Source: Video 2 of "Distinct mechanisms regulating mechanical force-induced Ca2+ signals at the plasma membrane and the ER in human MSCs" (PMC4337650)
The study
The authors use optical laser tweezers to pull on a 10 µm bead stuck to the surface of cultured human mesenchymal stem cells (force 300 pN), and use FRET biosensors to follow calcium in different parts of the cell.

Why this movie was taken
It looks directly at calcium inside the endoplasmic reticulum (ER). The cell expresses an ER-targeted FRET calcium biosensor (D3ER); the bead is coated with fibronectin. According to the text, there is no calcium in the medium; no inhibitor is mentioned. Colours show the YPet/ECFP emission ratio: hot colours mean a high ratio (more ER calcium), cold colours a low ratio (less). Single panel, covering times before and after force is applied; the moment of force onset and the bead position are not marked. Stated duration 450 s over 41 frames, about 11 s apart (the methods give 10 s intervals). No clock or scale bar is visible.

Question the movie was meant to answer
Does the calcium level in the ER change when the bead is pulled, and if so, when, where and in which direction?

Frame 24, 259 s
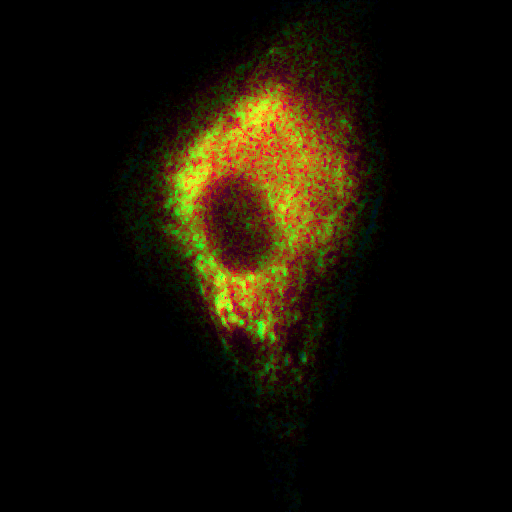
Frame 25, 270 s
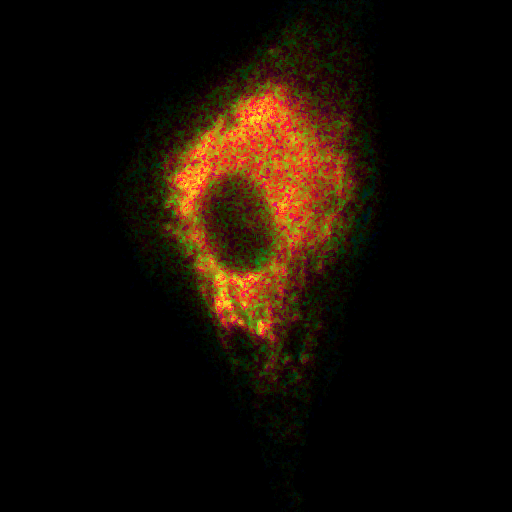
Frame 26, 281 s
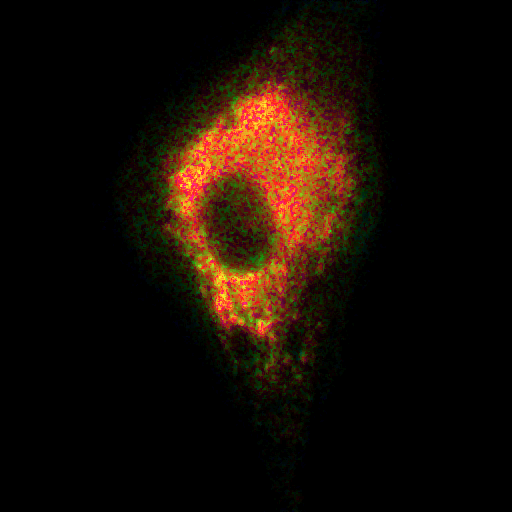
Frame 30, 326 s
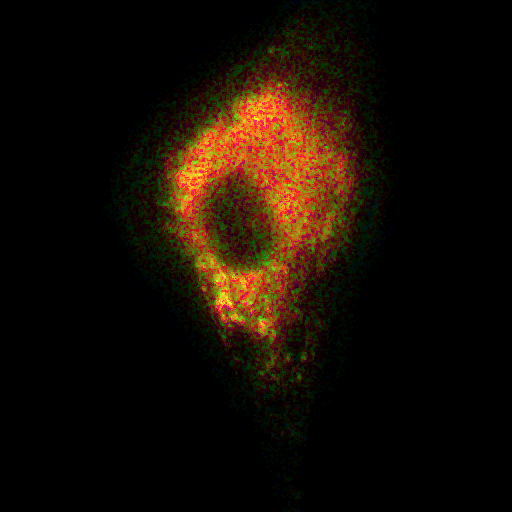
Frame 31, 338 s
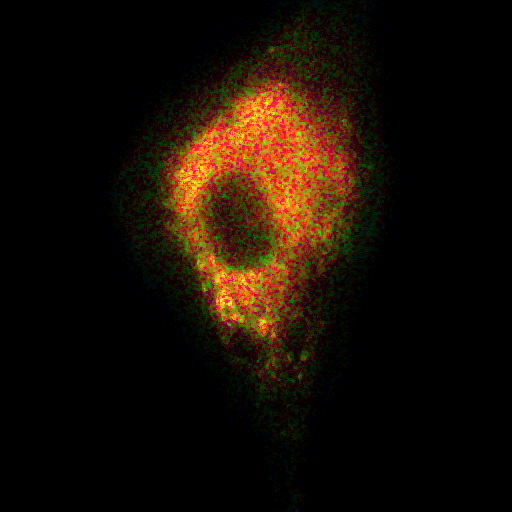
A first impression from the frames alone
Two store-wide, single-frame falls in ER calcium reading, seen only after force onset, each reversed by the next frame. Frames: D3ER drops abruptly at 259 s and 349 s (share of ER reading low about 43% and 41%, against at most 23% at rest per the notes). It is back to mostly high at 270 s and 360 s, with no front. Nothing comparable occurs in the 17 frames before the Force label. Knowledge: IP3-receptor release with SERCA recapture can lower and refill a store without outside calcium. Inference: pulling may turn a steady store into one that releases in brief pulses rather than emptying. Recovery within about 11 s is fast, and an optical cause is partly supported.

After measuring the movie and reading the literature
ER calcium dips are probably one-frame blur mismatches
In the one pulled cell that can be checked, both brief drops in the ER calcium reading (2 of 41 frames) coincide with the acceptor picture looking blurred relative to the donor picture, which would make bright ER look lower and the dark nucleus look higher in calcium; the raw pictures that would settle it are not available.

The movie asks whether pulling a bead on a human mesenchymal stem cell empties its ER of calcium. The first reader saw two abrupt one-frame falls in the ER sensor. They are there: the low-ratio share is 0.40 and 0.39 in frames 24 and 32, against 0.20-0.27 in the other 39. This is one cell and two events. No raw channels, insensitive control or unpulled ER cell can be examined, so the cause remains an inference.

The fall is not store-wide. In both events the brightest ER drops by 18-20 degrees of hue, while the nucleus rises by 21-23 and the halo around the ER by 10-12. Light over the nucleus should be mainly out-of-focus ER light and should fall with the store (inference).

A blur mismatch predicts these signs. If the acceptor image is softer than the donor image, acceptor light spills from bright ER into dark places. A blur template explains 44% and 47% of the two change maps; its coefficient is 102 and 105, and between -23 and +26 in all 39 other frames. The acceptor's contrast relative to the donor falls to 0.79-0.87 in these frames only, whichever channel sets the displayed brightness. In frames 16-17 both channels go soft together and no dip follows. The methods use a filter changer for the two emissions, so they are presumably taken one after the other.

Several measurements go against a blur-only account. It leaves 2-4% of the whole-cell ratio fall unexplained and overshoots the halo nearest the ER (predicted +22 to +31 degrees, seen +1 to +10). A sensor leaked into the cytosol fits that halo better, yet predicts a rise far from the ER, where the reading falls. Across 16 regions the error is 9.3 degrees for blur, 7.9 for blur with a 3% loss, 12.2 for the leak and 25.6 for a plain ratio fall. A small real release together with blur is therefore not excluded. Timing adds little: two random events would both fall in the later 24 of 41 frames one time in three.

The paper reports both dips. Figure 3A marks them as episodes of ER calcium release, and Figure 3B shows the same rim-and-nucleus pattern. Its group data (Figure 3C, n=3 controls; ER delay near 90 s) come without traces and cannot be tested here. Its case for ER release from cytosolic spikes, abolished by thapsigargin and 2-APB, does not depend on this movie.

So the dips are real pixels, probably not calcium pulses, and the pulse-and-refill idea gains no support. The raw ECFP and YPet images of two time points would decide it.

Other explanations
1. Real store-wide release and refill within about 10 s, alone: about 4%. For: after force; the source's mean ER delay (about 90 s) resembles its cytosolic delay (about 100 s). Against: nucleus and halo rise in 2 of 2; uniform loss fits worst (25.6 deg).
2. Small real fall (1-4%) plus blur in the same frames, e.g. a contraction or bead jerk that also moves the cell: about 10%. For: residual fall and the best fit. Against: needs two things at once in 2 of 2 events; the residual may be display clipping.
3. Real ER release plus sensor leaked into cytosol and nucleus that reads a cytosolic rise: about 7%. For: gives both signs, and fits the halo at 0-14 px better than blur; PMC5038697 notes poor ER retention of cpV-ended cameleons. Against: predicts +13 to +15 deg at 30-80 px, seen -4 to -15; top and bottom of cell predicted +13 to +15, seen -3 to -10; overall error 12.2. Only one leak setting was tried.
4. Lateral misregistration alone: about 1% (R2 0.01-0.04).
5. Drift, bleaching, splicing: negligible; one-frame reversal, no repeated frames.

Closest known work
Nearest: PMC4337650 (source; passages and all figures opened): same two dips, read as ER release. What is left as new is only the re-reading: opposite-sign nucleus and halo, and loss of relative YPet contrast in those 2 frames.
PMC5038697 (passages opened): ER cameleon D4ER; says ratiometric probes are independent of focal-plane shifts, which needs both channels in the same focus. Also D1ER near saturation at rest and poor ER localisation of cpV cameleons.
PMC4507692 (passages opened): ER cameleons fall with histamine plus SERCA block and refill once calcium returns; not one-frame dips.
PMC6956097 (passages opened): donor and acceptor emission recorded sequentially or simultaneously; advises preventing movement; does not show this artefact.
PMC7318612, PMC3203865 (search abstracts only): z-motion correction with a second channel; cameleon under vibration.
That channel mismatch gives false ratio edges is established knowledge.

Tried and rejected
Uniform ratio fall. Lateral shift and intensity-only change. Focus loss common to both channels (frames 16-17: no dip). Leaked sensor, one setting: fits worse than blur overall but better near the ER, so weakened, not excluded. Laplacian sharpness at 1.5 px showed no loss, noise-dominated. First region-mean simulation lacked noise and display rules. My guess at the Fig 3B circle gave no clean trace (-8.9 and -1.3 deg, sd 3.4), so hue was not calibrated to ratio and several scalings were used. One paper id could not be opened.

